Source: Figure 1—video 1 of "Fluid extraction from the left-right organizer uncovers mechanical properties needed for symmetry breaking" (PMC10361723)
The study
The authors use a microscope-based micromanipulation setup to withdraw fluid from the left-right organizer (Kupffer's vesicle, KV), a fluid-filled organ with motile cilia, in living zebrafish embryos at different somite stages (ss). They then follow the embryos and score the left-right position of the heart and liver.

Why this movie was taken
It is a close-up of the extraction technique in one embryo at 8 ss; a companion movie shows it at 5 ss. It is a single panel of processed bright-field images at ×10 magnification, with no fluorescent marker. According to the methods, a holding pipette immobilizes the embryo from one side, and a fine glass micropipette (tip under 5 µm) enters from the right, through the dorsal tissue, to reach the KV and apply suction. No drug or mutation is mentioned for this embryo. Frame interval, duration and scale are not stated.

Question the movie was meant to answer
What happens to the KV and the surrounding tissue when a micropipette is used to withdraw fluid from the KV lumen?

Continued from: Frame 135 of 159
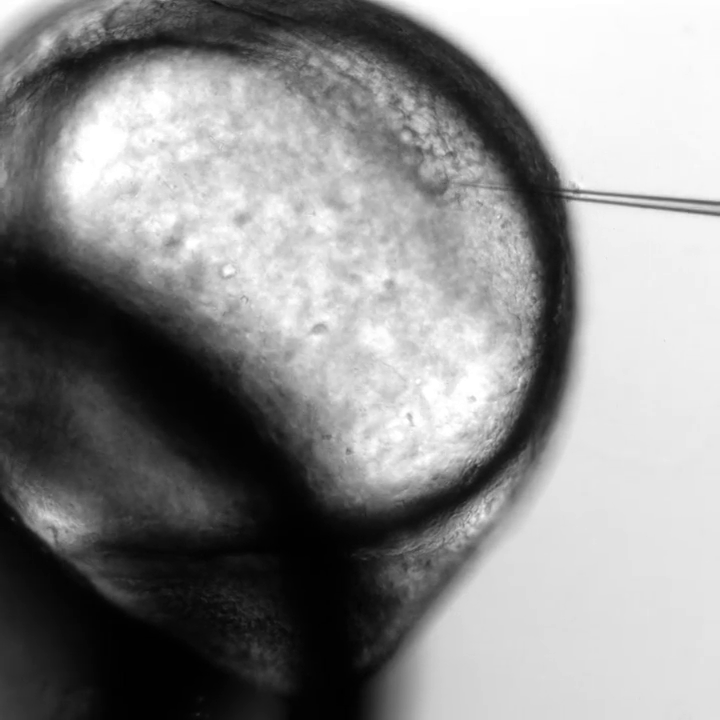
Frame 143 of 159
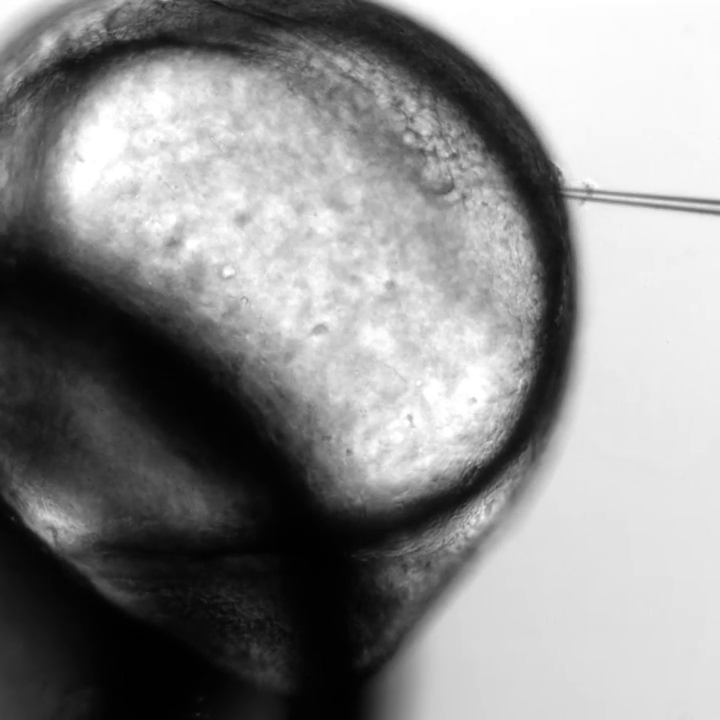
The micropipette is sliding out of the tissue, and the dorsal tissue follows only partly, while the KV does not refill. The clinging material rides outward on the shaft by about a quarter of the inflated KV's width, mostly in the last few frames, and now sits clear of the embryo surface. A rough patch stays behind at the entry point. A slightly thinner part of the shaft meets the surface, so the glass itself is moving rather than the clump slipping along it. The rough patch and the rounded cells follow outward by roughly a fifth of the glass's travel, with little movement of the yolk, so the tissue slips along the glass but still has some friction on it.

Inside, the glass fades along its length, so it has also left the focal plane, and the tip can no longer be placed. The rounded outline at the end of the cells keeps roughly its size while its lower border sharpens, which fits a change in focal depth better than fluid re-entering. There is no visible leak, but the shaft still meets the surface, so sealing remains untested.

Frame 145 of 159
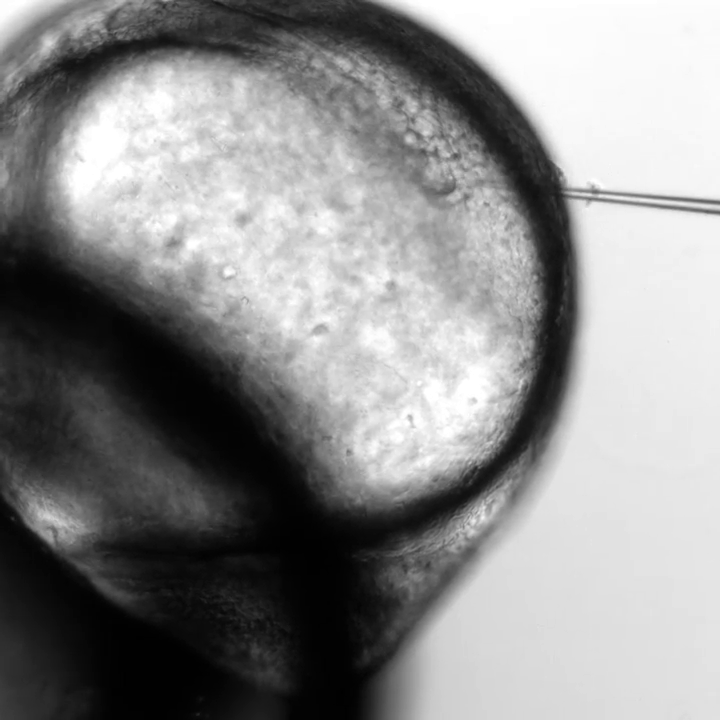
The micropipette slides a little farther out and the dorsal tissue still follows it, while the emptied KV does not respond. In the first of these two steps the clump on the shaft moves slightly farther from the embryo. The cells around the KV, the emptied vesicle and the rough patch at the entry point move outward too, by about a third of that distance, and the yolk by less. The clump has separated, but the tissue along the track therefore still drags on the glass. In the second step almost nothing moves.

A faint line still runs from the entry point toward the rounded outline. It may be out-of-focus glass or the track it occupied, so the tip's position remains uncertain. The outline keeps its size and the rounded cells hold their arrangement, with no visible leak. The KV wall shows no elastic reopening, but until the glass clears the surface, recoil and sealing of the puncture remain untested.

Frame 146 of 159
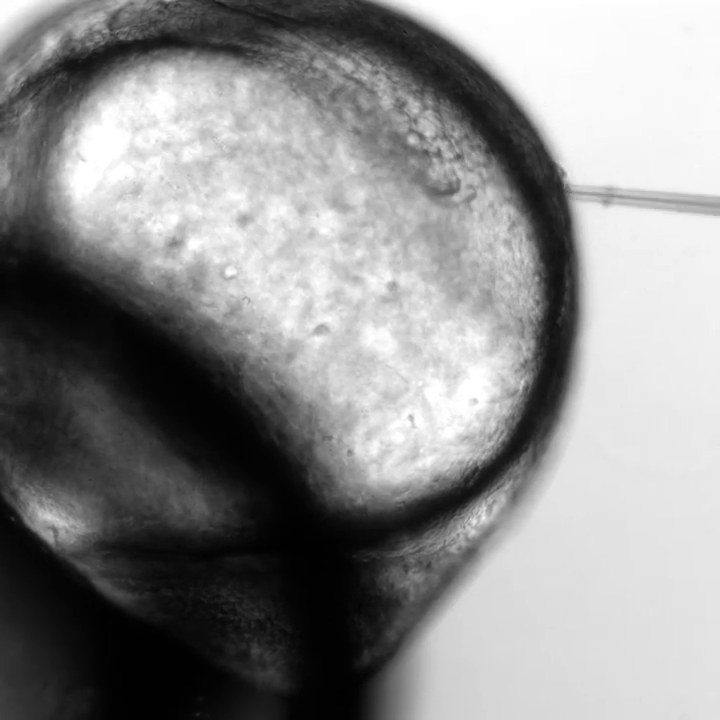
The micropipette is sliding outward faster than before and the tissue around the KV is pulled along with it, while the emptied KV does not reopen. The clump on the shaft moves by more than a quarter of the inflated KV's width in this one step. The emptied vesicle and the rounded cells beside it follow by about a fifth of that, the rough patch at the entry point slightly less, and the yolk and the embryo's far edge least. The deep dorsal tissue is thus stretched outward relative to the yolk, and friction acts along the track rather than only at the surface.

The faint line inside the tissue is no longer visible and the shaft outside blurs, partly because it moves during the exposure or averaging of this frame, and perhaps because it changes depth. The rounded outline persists without clear enlargement, and cell borders beside it sharpen. No yolk leaks, but the shaft still meets the surface, so recoil and sealing remain untested.

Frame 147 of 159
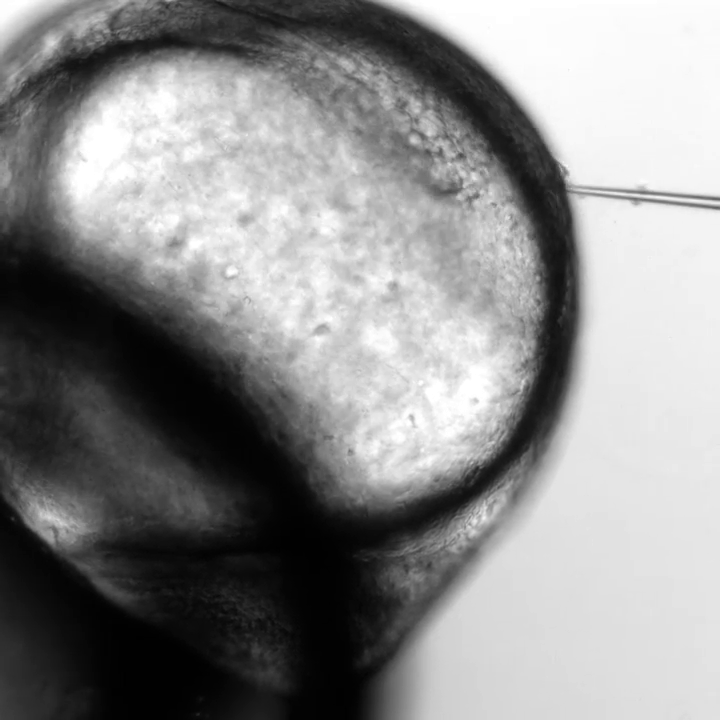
The pull on the tissue around the KV is still building as the micropipette slides out, and the emptied KV shows no reopening. The glass, marked by the clump now visible on both sides of it, travels about twice as far as in the previous step. The emptied vesicle and rounded cells follow by slightly less than before, the entry point by less again and the yolk least. Friction along the track therefore seems weaker for each unit of travel, perhaps because less, and thinner, glass remains inside. Even so, the steps add up: since the glass began this withdrawal the cells around the KV have been drawn outward by roughly a sixth of the inflated vesicle's width, more than the yolk.

The rounded outline loses its smooth lower border, and grainy, rounded cells appear there instead. A change in focal depth, or the tissue being pulled through the plane, probably explains this better than further collapse, and it leaves open whether a residual pocket exists. No tear or yolk leak is visible, but the shaft still meets the surface, so sealing and wall recoil remain untested.

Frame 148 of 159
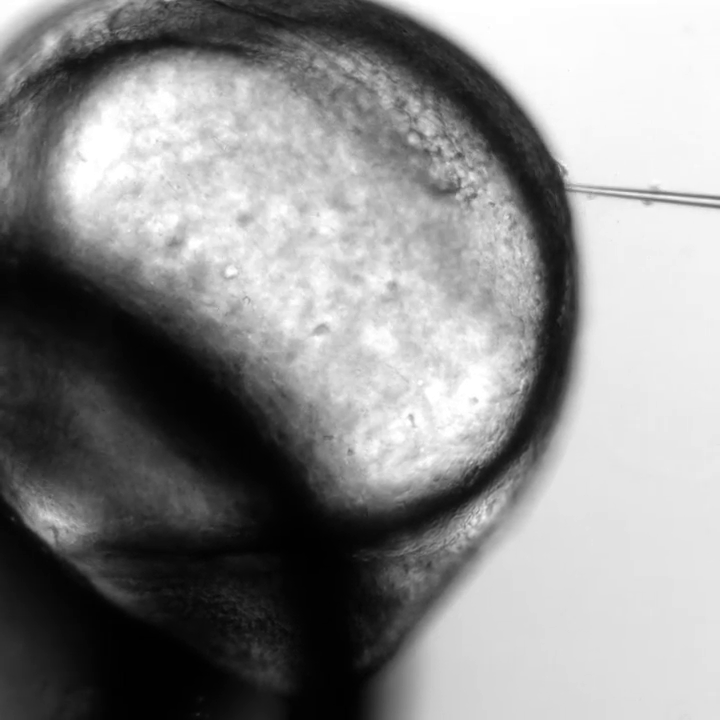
The tissue around the track begins to relax back into the embryo even though the micropipette keeps sliding out, and the emptied KV does not reopen. The clump on the shaft and a smaller fragment nearer the embryo both move outward, and the glass meeting the surface looks thinner, as expected if a narrower part of the taper is emerging. In the same step the cells around the KV, the emptied vesicle and the rough patch at the entry point reverse and move slightly inward, the yolk less. The glass has therefore lost enough grip for the tension built up over the previous steps to start releasing, probably because only the fine end of the taper remains inside.

At the KV, the grainy, rounded cells beside the dark fold look unchanged, with no rounded lumen. No yolk or tissue escapes around the shaft, but the glass still meets the surface, so sealing of the puncture remains untested.

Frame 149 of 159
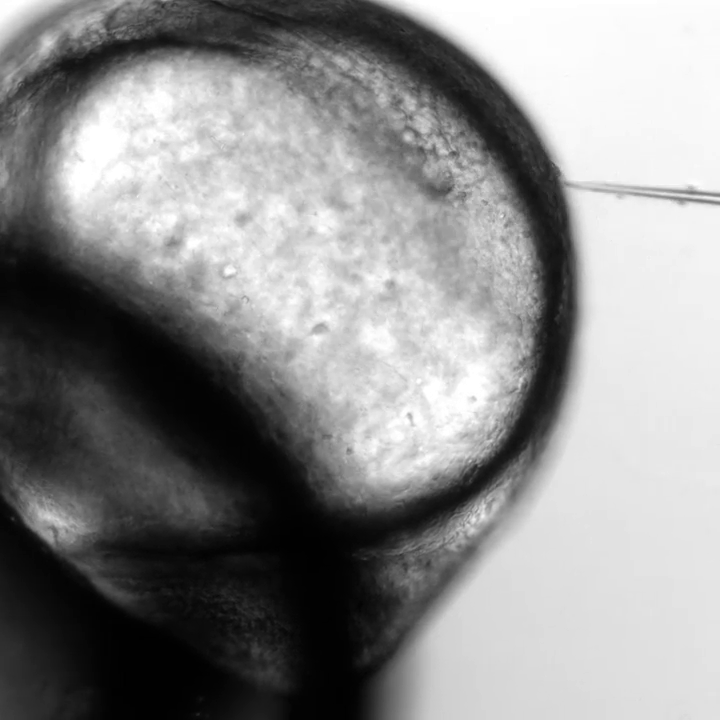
The tissue around the track recoils strongly into the embryo as the micropipette comes free, while the emptied KV does not refill. The clump and the smaller fragment on the shaft again move far outward together, and the taper now narrows almost to its tip at the surface, so little or no glass remains in the tissue. The cells around the KV and the emptied vesicle spring inward by nearly a tenth of the inflated KV's width, the largest tissue movement in a single step so far. The entry patch moves slightly less, and the yolk far less. About two thirds of the outward displacement built up during this withdrawal is now recovered. This is elastic recoil of the dorsal tissue released by the glass; it reports the tissue's stiffness, not the KV's ability to reopen.

At the KV, the rounded outline with its smooth lower border is visible again, and the grainy cells beside it are less distinct. Its return supports a focal or tissue shift rather than further collapse, but it could still be a residual pocket or a cluster of cells. No leak is visible; sealing cannot yet be judged.

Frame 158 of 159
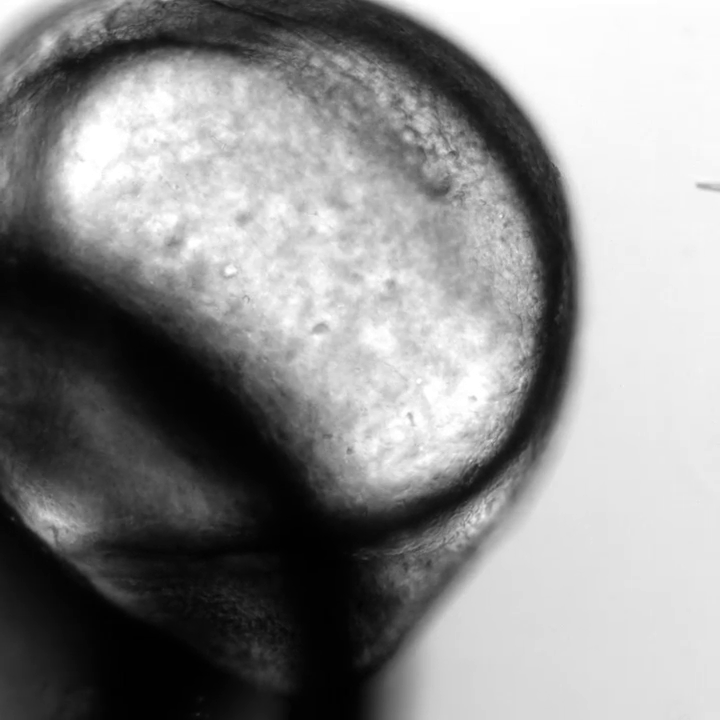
The emptied KV stays collapsed now that the micropipette has left the embryo, so continued suction or the glass itself is no longer needed to keep it closed. The tip clears the surface at the start of the interval and moves away, yet no rounded lumen returns. The dorsal tissue does not move further either, so its elastic recoil was complete when the glass came free. The outline at the end of the rounded cells keeps its size and remains either a residual pocket or a cluster of cells. Recoil is not a simple test of wall stiffness, because even a springy sac needs fluid to reopen, so a slack wall and a closed track blocking inflow both fit.

The dorsal tissue probably closes passively around the narrow track: only slight roughness marks the entry point, with no gaping hole, extruded cells or yolk. Clear fluid could still seep unseen, and active wound repair is not shown. The rounded cells and yolk keep their arrangement, so visible damage is local. Secretory refilling, ciliary recovery and later organ laterality need longer follow-up.

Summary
The KV is an epithelial sac that, from other work, inflates by chloride secretion and osmotic water entry [PMC4728361], so that motile cilia can drive the flow that sets left-right asymmetry. Neither cilia nor flow is resolved here. The frame interval is unknown, so times are frame numbers.

From frame 1 to frame 34, the KV stayed rounded around the micropipette tip, so puncture alone did not visibly deflate it. It then collapsed steadily over about ten frames (35–45) to a small, irregular outline, starting as a liquid interface swept along the shaft, best explained by suction drawing out luminal fluid. It stayed collapsed through frame 97 with the tip in place. The glass then backed out in stages. A first pull at frames 97–99 and a sideways swing at 107–109 carried the dorsal tissue with them. Small shifts of embryo and focus followed (119–135) without a large lumen reappearing. The final withdrawal began around frame 139: the cells around the KV were drawn outward by about a sixth of the inflated vesicle's width by frame 147, more than the entry point or yolk, then recoiled by about two thirds of that by frame 149 as the tip came free. The pipette was clear of the embryo from frame 150, and the KV had not refilled by frame 158.

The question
Partly answered. Suction collapses the KV, and the surrounding tissue stays largely intact. Frames 1, 21 and 34 show the inflated vesicle with the tip already in place, and frames 45–97 show the collapsed state. Comparing frames 1 and 97 is most persuasive, because the pipette and neighbouring tissue have barely moved while the rounded KV is gone. Frames 139–158 show withdrawal that stretches the tissue transiently, without visible tearing, yolk leakage or refilling.

The movie does not show whether emptying was complete: a rounded outline near frames 129–158, about three fifths as wide as the inflated KV, may be residual lumen or a cluster of cells. It also cannot show microscopic damage, epithelial sealing, ciliary function, later refilling or organ laterality.

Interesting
1. The inflated KV held its shape around the inserted tip (frames 1–34), and the tissue later moved with the glass (frames 97–99 and 139–147). The epithelium and overlying tissue may fit tightly around it. I am moderately confident that no large leak occurred. A fluorescent dextran in the lumen, with puncture but no suction, would test this.

2. The dorsal tissue sprang back when the glass came free (frames 147–149), but the KV did not spring open (frame 158). The surrounding tissue is thus elastic, while the KV wall may be slack, its apical surfaces may adhere, or a closed track may block inflow. I am confident about the recoil and the lack of visible reopening over this short interval, but not about the cause of the latter. Longer imaging with labelled membranes, with and without saline re-injection or CFTR inhibition, would separate wall mechanics from secretion.

3. Cells appear to occupy the former lumen, yet neighbouring rounded cells hardly move (frames 1 and 97). The KV cells may thicken or fold as their wall area shrinks, or tissue outside this plane may move in. This is a guess, as focus matters. Three-dimensional membrane imaging before and after suction could measure cell shape and track neighbours.

